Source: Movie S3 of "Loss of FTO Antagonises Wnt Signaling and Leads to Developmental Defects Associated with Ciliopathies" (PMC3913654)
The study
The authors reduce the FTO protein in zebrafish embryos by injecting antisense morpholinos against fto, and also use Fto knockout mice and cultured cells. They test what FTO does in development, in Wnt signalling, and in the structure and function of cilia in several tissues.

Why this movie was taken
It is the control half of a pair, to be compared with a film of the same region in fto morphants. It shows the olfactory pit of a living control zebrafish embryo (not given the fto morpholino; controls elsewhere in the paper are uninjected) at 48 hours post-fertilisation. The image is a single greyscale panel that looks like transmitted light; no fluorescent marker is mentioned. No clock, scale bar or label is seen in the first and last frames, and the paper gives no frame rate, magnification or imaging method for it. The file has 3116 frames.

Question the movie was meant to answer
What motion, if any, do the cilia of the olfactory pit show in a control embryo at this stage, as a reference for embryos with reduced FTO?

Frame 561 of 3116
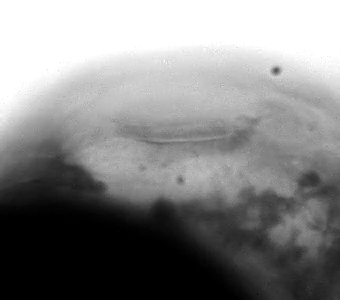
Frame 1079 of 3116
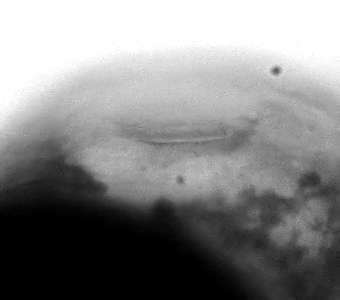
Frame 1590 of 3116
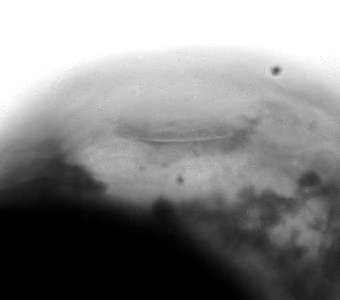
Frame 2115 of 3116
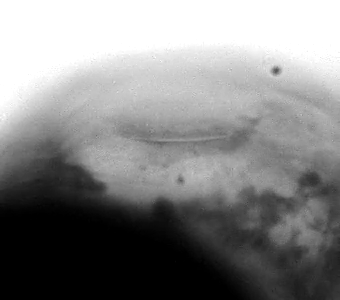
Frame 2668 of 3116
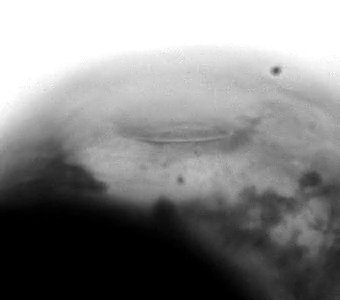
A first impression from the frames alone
The lumen's rhythm sits at the sampling limit: the cilia may alternate between two phases in successive distinct views. The notes measured a return every 13 to 15 file frames, confined to the lumen. The background gives 3116 frames but only about 446 distinct ones, so a distinct view lasts about 7 file frames on average and the rhythm is close to two distinct views. Inference: this is near the fastest rhythm the recording can show. It is probably a strobed alternation, as expected if cilia beat near half the original frame rate or an odd multiple of it. The period is then not a beat rate. A narrow alternation lasting through the movie would still mean that the beat frequency is steady and shared by many cilia. The rival reading is a codec that alternates sharper and softer stored views, because the streaks sharpen and then smooth, and such loss would be worst in a fine, moving texture. The notes did not connect the rhythm to the number of distinct views.

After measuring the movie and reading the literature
Supposed two-view cilia flicker comes from frame skipping
In one control fish a real rhythm, most likely beating cilia, is confined to the nose pit, but the idea that the film can only just catch it rests on a count of distinct pictures that is wrong and that matches looking at every seventh frame.

The olfactory pit of a two-day zebrafish carries motile cilia, and this film of one control embryo was made to show them beating. The first reader noticed a return every 13-15 file frames in the lumen and joined it to a stated count of 446 distinct views. That made the rhythm about two views long, hence a strobed alternation at the recording's limit.

The count does not hold. Taking every sixth frame gives 520 images, and 520 of 520 differ, in the lumen as elsewhere. The figure 446 is exactly what every seventh of 3116 frames yields, and the supplied stills open with that spacing. That thinning produced it is inference, but a close one. Shorter repeats, the capture rate and the codec's frame types could not be tested.

The rhythm itself is real. A band at 0.38-0.47 cycles per sample, 12.8-15.8 file frames unfolded, fills the lumen in all four quarters and appears in none of 80 control blocks. It persists when the head is still, and it is not coherent with head motion. Its place and the movie's title point to cilia; no single cilium was resolved, so the cause is inferred.

It is not an alternation of two views. Such an alternation, injected into quiet tissue, gives a huge peak at the limit and a strict plus-minus pattern; the lumen shows neither. The line wanders rather than staying steady. Static tissue does not alternate in sharpness, against the codec rival. Several results also limit the rhythm: its autocorrelation is weak, three quarters of lumen pixels do not pass the strict threshold, and the left and right halves wander together only weakly. A slower lumen band at 0.20-0.26 is mostly head wobble.

The true beat rate stays unknown. If the reader's value came from an every-seventh stack, strides six and seven together favour an unfolded beat of about 13-15 file frames, comfortably sampled by the complete file. I could not confirm that origin or read adjacent frames.

In the one morphant film, the band was absent from three of three regions, although the control's signal would have been seen there at a quarter of its strength. View and focus differ, so this does not show that its cilia are still.

The passages I read give no frequency; Figure 5H shows fixed cilia. Nearest is work reporting local, patchy coherence in the larval nose, with another finding a common pit frequency near 20 Hz. Nothing new is established here.

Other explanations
1. Strobed two-phase alternation near the recording's limit (the reader's): about 3%. Against: premise fails; an injected alternation is unmistakable and the lumen does not resemble it. For: the lag-1 excess is negative (-0.21), as any rhythm above 0.25 cycles per sample would give.
2. Codec alternating sharp and soft views: about 3%. Against: alternation index in static tissue 0.007-0.023, lumen 0.07. For: none found, though minor sharpness peaks near 0.38-0.41 occur in pigment and lower tissue at 1.2-1.5 times median, within scatter. Known codec event: a jump about every 1000 file frames. Frame types unread.
3. Head wobble or its harmonic: about 3%. For: wobble bouts at 0.2-0.29, and a small sideways-shift rise near 0.42-0.46. Against: coherence of the lumen point with head shift in the band is 0.05-0.07, chance level; the strongest band ratio (2.38) is in a quiet stretch.
4. Noise: under 1%.
5. Folded, faster true beat: about 30%; concerns the beat's value, not its existence.

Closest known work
Nearest: PMC9940908 (passages opened): transmitted-light Fourier analysis of 4-day zebrafish nose cilia, examples 24.5-25.9 Hz, frequency patches stable over time, coherence falling by about 20 um. Same: a local, patchily coherent beat. Differs: age, calibrated rate.
PMC8393663 (passages opened): olfactory pit cilia at 4 dpf beat homogeneously near 20 Hz. Same: a common pit frequency. Differs: age, calibrated rate.
PMC3607980 (listing only, not opened): beat frequency from video.
Left as new: nothing established.

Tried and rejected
Repeated frames: none at stride 6. Codec sharpness: negative. Head-motion regression removed the 0.20-0.26 band, not 0.38-0.47. Raw image correlation at lags 1 and 2 (-0.002, 0.085) was dropped as evidence because codec persistence raises lag 1 in tissue (0.203); it was replaced by tissue-subtracted values with injected controls. S4: first registration crashed, second worked; a narrow-band scan found only specks; no band in 3 of 3 regions (0.73-0.90), injected S3 band at quarter amplitude gives 1.70-1.94. S4's wobble repeats about every 80 file frames; if a 2-2.5 Hz heart, about 160-200 frames per second, but S3 shows no comparable pulse, so I did not use it.

